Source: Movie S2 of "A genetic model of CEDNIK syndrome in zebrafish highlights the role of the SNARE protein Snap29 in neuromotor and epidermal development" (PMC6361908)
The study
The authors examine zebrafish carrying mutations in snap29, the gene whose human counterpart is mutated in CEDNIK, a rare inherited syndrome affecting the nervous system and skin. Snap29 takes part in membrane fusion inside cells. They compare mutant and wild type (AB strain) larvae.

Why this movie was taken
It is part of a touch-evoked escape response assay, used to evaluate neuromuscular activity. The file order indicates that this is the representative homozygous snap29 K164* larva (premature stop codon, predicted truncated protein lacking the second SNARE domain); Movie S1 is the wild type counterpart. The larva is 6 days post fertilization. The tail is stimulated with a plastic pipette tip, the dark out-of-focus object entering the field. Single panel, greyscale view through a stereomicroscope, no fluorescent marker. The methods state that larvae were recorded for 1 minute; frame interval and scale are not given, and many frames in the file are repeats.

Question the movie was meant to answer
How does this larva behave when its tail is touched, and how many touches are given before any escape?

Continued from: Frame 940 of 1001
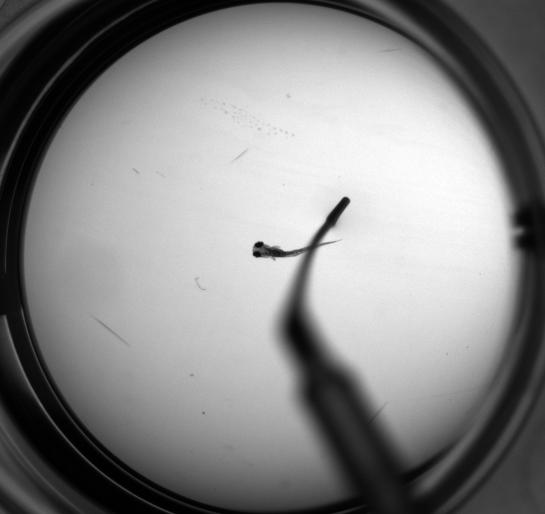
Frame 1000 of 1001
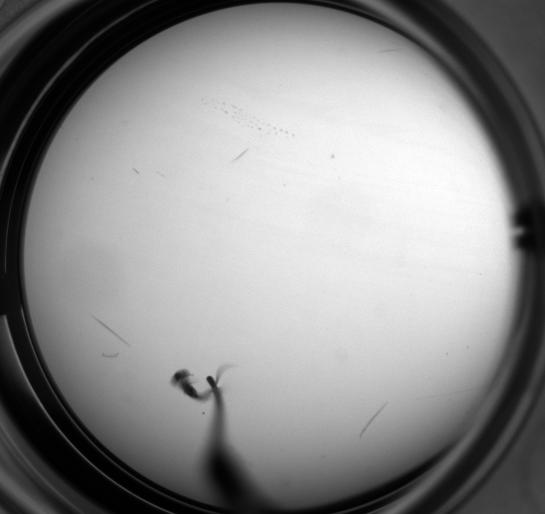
The larva is still turning and swimming vigorously at the end of the series, and this frame catches a fast bend in progress. From its last pause it swims about one body length, turns back past the tip, and ends with its tail hooked around it. The pipette then crosses the tail while the head stays put, so that contact probably fails to trigger swimming at once. The larva next swims over one and a half body lengths with the tip left behind, so axial muscle drives this move.

Now its trunk curves strongly to the right at the tip. Head and tail are motion-blurred while the tip is sharper, which argues for active one-sided contraction, although the pipette may hold the tail. It cannot be identified as a Mauthner-driven C-start.

Every clear turn here is again rightward, supporting a turn bias or persistent drive. In other larvae, successive turns often share a direction. Responses appear variable rather than absent; touch number, and any Snap29-related deficit, need closer timing and the wild type comparison.

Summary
A zebrafish larva escapes touch through a chain of sensory neurons in the skin, hindbrain and spinal circuits, motor neurons and axial muscle. Each chemical synapse in it depends on SNARE-driven vesicle fusion. Times are given as frame numbers; if the file spans the stated minute, two frames last about 0.12 s.

At frame 1 the larva rests straight and upright, untouched. The tip pushes its tail aside at about 23–27 and 43–47 without a swim, and the larva first escapes at 63–65, turning right by about 120 degrees and moving nearly a body length. By 223 it has made four more short escapes, and at 341–345 a fast one of nearly two body lengths. It reaches the dish wall by 391, follows the rim in serial bouts by 622, and reverses by 715. From 733 to 913 it often holds still as the tip arrives, then swims off, leaving the tip behind. It crosses over two body lengths at 869–877 and nearly three by 940, and is bending fast at 1000. Touch therefore still recruits its motor circuits, with variable delay and vigour and no obvious fatigue.

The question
The larva is responsive but not prompt. Two visible tail contacts bring no swim, and the third is followed by its first escape, about 40 frames after the first contact. True touch is inferred from the tail moving with the tip, so a lighter touch could have been missed. The wild type larva of the companion movie swims off within two frames of its first visible tail contact and lies about 1.7 body lengths away two frames later.

After that, this larva usually stays still when the tip reaches its tail or trunk, then turns and swims about one body length, sometimes more. The tip staying behind shows that these moves are self-powered, most clearly at 155, 343, 487, 691, 759, 873, 889 and 987. This fits reduced or more variable responsiveness, not failure of the motor system. Blaming Snap29 needs many larvae and siblings, since each movie shows one animal.

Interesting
1. The larva often pauses under the tip and then swims (153, 341, 689, 737, 757, 799, 887). The wild type larva also pauses under the tip later in its movie, so the pause itself is not special; the missed first contacts are the clearer difference. A raised or variable sensory threshold, slow synaptic recruitment, or contact that became firm late could explain them. Confidence is moderate for the pattern, low for the cause. Calibrated touch with high-speed video, plus recordings from sensory and Mauthner neurons in mutants and siblings, would separate these.

2. The larva's clear open-water turns, about twenty of 30 degrees or more, all go to its right throughout the movie, whichever side the tip is on. The wild type larva, approached by a pipette from the same side of the dish, turns both ways. Larvae normally turn away from a touch [PMC4904276] and chain free turns in one direction for several seconds [PMC4841782]; this streak lasts longer. It could be a persistent directional state, an individual bias, or left-right asymmetry in circuits or muscle. Confidence is good for the pattern, low for the cause. Side-controlled touches and long free-swimming recordings in many larvae would test it.

3. The larva keeps swimming through repeated stimulation, arguing against severe rundown of neuromuscular transmission. Its moves between successive images are often smaller than the wild type's (roughly 0.5–1.5 against 0.8–1.7 of its own body length), and it looks about 15% shorter, so subtle weakness or delayed growth could hide here. Confidence is moderate for the endurance, low for the difference. Motor nerve stimulation trains with muscle recordings would test it. Residual function of the truncated protein, maternal supply or another SNAP protein could contribute; protein assays, maternal-zygotic mutants and double mutants could tell.

